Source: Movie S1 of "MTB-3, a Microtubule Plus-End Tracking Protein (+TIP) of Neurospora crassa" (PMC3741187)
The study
The authors tag MTB-3, the Neurospora homologue of the microtubule-binding protein EB1, with GFP and film it in living cells of this filamentous fungus. They also study mutants, including a strain lacking mtb-3, and the effects of drugs against microtubules and actin.

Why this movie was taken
It is part of the basic description of MTB-3 in untreated, mature hyphae that are not motor-protein mutants. Green is MTB-3-GFP, expressed from the ccg-1 promoter at the his-3 locus. Red is FM4-64, a dye that stains the plasma membrane and organelle membranes. Single panel, merged colours, laser scanning confocal microscopy with a 100x oil objective, living hypha under an inverted agar block. One hypha is shown, with its rounded end to the right. There are 15 frames; the printed clock runs from 0.0 to 65.6 s, so about 4.7 s per frame if evenly spaced. No scale bar is visible in the frames supplied.

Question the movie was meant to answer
Where is MTB-3-GFP in a mature hypha, what form does the signal take, and how does it change over time?

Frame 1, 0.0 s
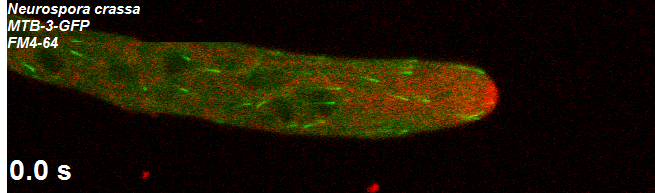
This hypha is a tip-growing cell. Secretory vesicles carrying membrane and wall-building enzymes travel to the apex, gather in the Spitzenkörper and fuse there, while turgor pushes the softened wall forward. Microtubules serve as long-distance tracks for vesicles and nuclei. EB1 proteins in other organisms recognise the GTP-like lattice at growing plus ends and fall off as it ages, so a polymerising end carries a comet of EB1. MTB-3-GFP should therefore report where microtubules are growing, and the movie asks whether it does so in a mature hypha.

At this moment MTB-3 is already in short, separate streaks, mostly aligned with the long axis, scattered through the cytoplasm and along the cortex, over a dimmer haze that is probably unbound protein. Several streaks lie along the flanks of the dome, but few reach the extreme apex. There FM4-64 is most concentrated, consistent with accumulated vesicles and an active Spitzenkörper, grading back into the subapical cytoplasm. Rounded regions farther back exclude much of both signals and are probably nuclei or vacuoles. One frame cannot show which way the streaks move, or whether the tip is extending; the medium just ahead is still empty, so any advance will show there.

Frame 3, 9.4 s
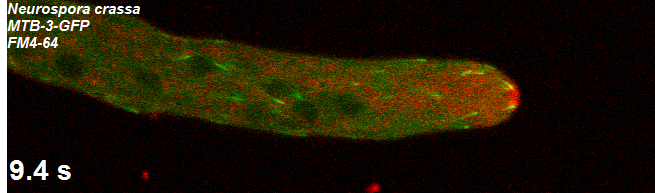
The hypha is extending, and its microtubule ends now reach the growth zone. The apex has advanced by about a quarter of a hyphal width past debris that stayed put, so wall and membrane are being added at the tip. The dark rounded organelles moved forward by a similar distance or up to about a third more, keeping roughly in step with the apex. Turgor-driven bulk flow probably carries them, as described for nuclei in other *Neurospora* work, though motor transport could contribute.

MTB-3 streaks have been redistributed throughout: few can be matched to their earlier positions, as expected if ends bind MTB-3 only while growing. The apex is the possible exception. At 4.7 s one bright end already lies against one side of the FM4-64 cap, while another streak slants toward the cap from farther back; by 9.4 s streaks flank the cap on both sides, one of them on the flank occupied at 4.7 s. Those two are brightest at their apical ends with fainter tails behind, suggesting plus ends growing tipward. At 4.7 s per frame I cannot follow one comet with confidence: the flank end may have kept pace with the tip or been replaced, and some may simply enter or leave focus.

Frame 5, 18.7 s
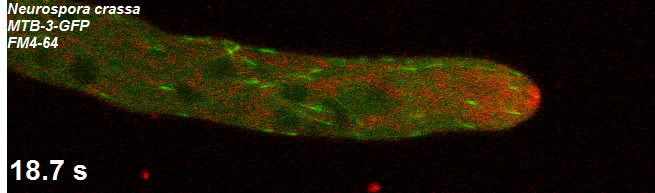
Microtubule ends come and go at the growth zone, while tip extension runs on steadily. The two bright MTB-3 streaks beside the FM4-64 cap are gone by 14.1 s. A faint line then follows one flank of the dome up to the apical membrane, perhaps the same microtubule carrying less MTB-3, and few bright comets remain in the dome. By 18.7 s new ones occupy it, mostly short of the cap, though a small weak spot touches the membrane at the very apex. Plus ends probably slow or stop growing on reaching the apex and lose MTB-3, though leaving the focal plane would look the same. Meanwhile the apex gained roughly equal lengths in both steps and kept its cap, so extension does not need a bright comet there at every moment. Vesicles already stored in the Spitzenkörper could bridge the gaps.

Farther back, comets keep turning over along the cortex and between the dark organelles. Those organelles all moved tipward, but one travelled nearly twice as far as the apex and others less. My earlier "in step" was too uniform: motors or uneven flow probably add to bulk flow.

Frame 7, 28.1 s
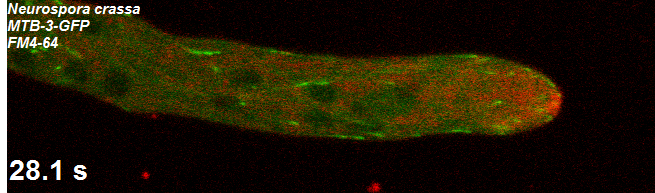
Microtubule growth has returned to the apex for another brief visit. At 23.4 s an MTB-3 streak lies against the side of the FM4-64 cap. It could be the streak that sat just short of the cap at 18.7 s, grown tipward, though the sampling cannot prove the match. By 28.1 s it is no longer distinct, and many fainter short signals flank the cap and line the dome cortex. This repeat supports ends losing MTB-3 on arrival, but loss of focus remains possible. The apex advances by similar lengths in both steps, yet its cap is dimming: FM4-64 there is now about 1.4 times that in the cytoplasm just behind, against about 1.65 times at the start, while the dye farther back has hardly changed. The vesicle cluster may be shrinking or slipping from focus.

Farther back, one streak bends with the cortex where the hypha curves, and others run alongside a dark organelle, so growing microtubules probably bend along the wall and around large organelles. The trackable organelles now all keep up with or outpace the apex, some by about half again or more, suggesting that motors or faster local flow add to their advance. The laggards noted earlier were probably only temporarily slow.

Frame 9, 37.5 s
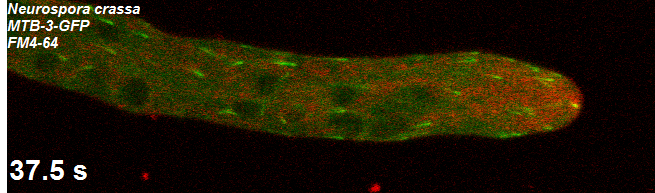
A growing microtubule end now appears distinctly inside the vesicle-rich cap, where earlier there was at most a weak spot. MTB-3 forms a faint streak inside the FM4-64 cap at 32.8 s, and a compact, bright spot lies there at 37.5 s, just behind the apical membrane. If this is one end, it kept its MTB-3 while the tip moved on, so it probably grew about as fast as the cell extended. A newly arrived second end would look the same. Either way, rapid loss of MTB-3 on reaching the apex, which I favoured, is not a fixed rule. Such an end could deliver vesicles directly to the Spitzenkörper.

The apex again gains nearly equal lengths in both steps, so this visit brings no obvious burst of extension, and the FM4-64 cap goes on dimming rather than filling. Comets elsewhere keep turning over. My view that organelle lag was temporary was too strong: some lag the apex slightly again, while one catches up with its neighbour, more consistent with uneven flow or motors than uniform bulk flow.

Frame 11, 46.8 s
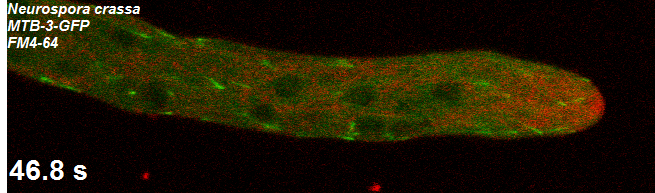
The microtubule end in the vesicle-rich cap has stopped growing there or left focus, while extension continues unchanged. At 42.2 s the compact MTB-3 spot is gone. A faint streak slants to the cap from its other side, more likely a second end than the first, and the dome behind is crowded with short streaks, so many microtubules are growing there together. By 46.8 s most have gone and the cap holds no distinct MTB-3. Two short streaks lie just behind it, probably ends still growing tipward. Activity at the cap can therefore span several frames, but it remains transient and may involve a succession of ends. The apex gains about the same length in both steps, although FM4-64 is now only about 1.3 times as concentrated in the cap as just behind it. Any vesicle store outlasts individual microtubule contacts but looks smaller than at the start, unless focus has shifted.

Farther back, one streak lies almost across the hypha, beside the rear edge of a dark organelle near the cortex. Growth is therefore mostly, not strictly, axial; the organelle may deflect that microtubule. One organelle barely advances in the first step, then outpaces the apex in the second. Such stop-and-go movement suggests that motors or local obstruction act on top of bulk flow.

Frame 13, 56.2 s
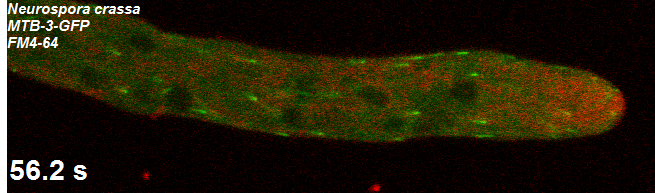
Several microtubule ends now converge on the apex together, and the visit again fades within one sampling interval. At 51.5 s one MTB-3 streak, brightest at its tipward end, meets the side of the FM4-64 cap, while a fainter line slants toward a small spot at the apical membrane on the cap's other side. These may be the two ends seen behind the cap at 46.8 s. By 56.2 s only diffuse signals flank the cap, so those ends probably stopped growing or left focus. The apex gains equal lengths in both steps, whether or not ends are touching it.

Farther back, the crosswise streak is gone by 51.5 s, and by 56.2 s comets lie in series along the cortex, as if several microtubules follow the same edge.

The organelles now move at steady but different speeds, some outpacing the apex and one clearly lagging, so stop-and-go motion is not general; local flow or different motor engagement would fit.

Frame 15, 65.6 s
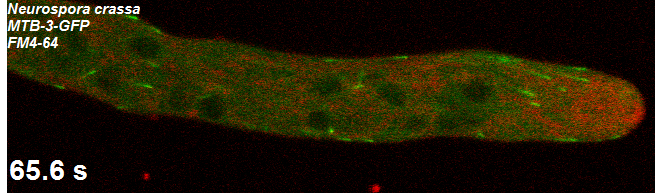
Microtubule growth refills the subapex while extension continues without any distinct comet in the cap. At 60.9 s the dome holds almost no clear MTB-3 comet, only weak signal along one flank. By 65.6 s a loose group of streaks, mostly angled tipward, lies well behind the apex and others line both flanks. Some may have grown in from farther back, such as the cortical streak visible at 60.9 s, but the sampling cannot prove it. The apex gains nearly equal lengths in both steps, yet the FM4-64 cap has faded until it is only about 1.2 times as intense as the cytoplasm behind. A large stored pool therefore explains continued extension less easily than before; steady delivery with little accumulation, or a cluster out of focus, would also fit.

One organelle near the rear stalls while another outpaces the apex by over half, and the one nearest the tip keeps pace, then slows. The steady speeds I noted last time therefore did not last, which favours intermittent motors or obstruction on top of flow.

Over the whole movie, MTB-3 forms short-lived, mainly axial streaks in the cytoplasm and along the cortex, reaching the cap only intermittently, as expected of a plus-end marker.

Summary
This hypha grows by adding membrane and wall at its apex. From other work, microtubules carry vesicles and organelles along the hypha (PMC5133687), and EB1 proteins mark growing plus ends. Over 65.6 s the apex advanced about 1.8 hyphal widths, with similar gains in every step, while the wall contour behind it held its shape. The FM4-64 cap did not stay constant: it fell gradually from about 1.65 to 1.2 times the intensity of the cytoplasm just behind, although the dye farther back hardly changed. MTB-3 formed short streaks throughout the cytoplasm and along the cortex, few of them traceable from one frame to the next, so the population of growing ends probably turned over within seconds. Ends came to the apex intermittently: beside the cap at 4.7, 9.4 and 23.4 s, inside it at 32.8–37.5 s, and from both sides at 51.5 s, with weaker contacts between. The dome was crowded with comets at 42.2 s, held few bright ones at 14.1 s and almost none at 60.9 s. Large dark organelles, probably nuclei or vacuoles, moved tipward at uneven speeds. Extension continued both between visits and as the cap dimmed.

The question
The movie answers location and form clearly, and change over time partly. MTB-3-GFP lies in short, comet-like streaks, mostly along the long axis, in the cytoplasm and at the cortex from the apical dome backward, over a diffuse haze that is probably unbound protein (0.0, 18.7 and 65.6 s). It reaches the apical cap only at times: a compact spot is there at 37.5 s and nothing distinct at 46.8 s. The streaks are replaced throughout, as expected of a plus-end marker. Sampling at 4.7 s leaves direction, speed and lifetime unproven, since ends can also leave focus. Direction should not be assumed: a faster film of cortical comets from the same study shows some travelling toward the tip and others away from it, and mixed microtubule polarity is reported at *Neurospora* tips (PMC5133687). Without a microtubule label, plus-end binding remains an inference.

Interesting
Extension stayed steady whether or not comets touched the cap, and while FM4-64 in the cap declined. Growth may depend on the rate of vesicle delivery and fusion, perhaps along actin, more than on the size of the visible store. I am confident of the steadiness but less so of the independence, since out-of-focus ends would be missed and dye redistribution, local bleaching or a focus shift could dim the cap. Fast volumetric imaging with a genetically tagged vesicle marker, and brief microtubule depolymerisation, would test it.

The compact spot at 37.5 s may be a plus end held at the Spitzenkörper, perhaps captured there. My confidence is low, because it was seen once and a newly arrived end would look similar. Subsecond imaging with labelled tubulin and a Spitzenkörper marker would distinguish these.

The foremost visible dark organelle stayed roughly two hyphal widths behind the apex at both 0.0 and 65.6 s, although individual organelles moved unevenly. The cell may actively keep large organelles out of the growth zone. I am moderately sure of the spacing but unsure of its cause, since one focal plane could hide others. Nuclear and vacuolar markers, with dynein or kinesin mutants, would test it.

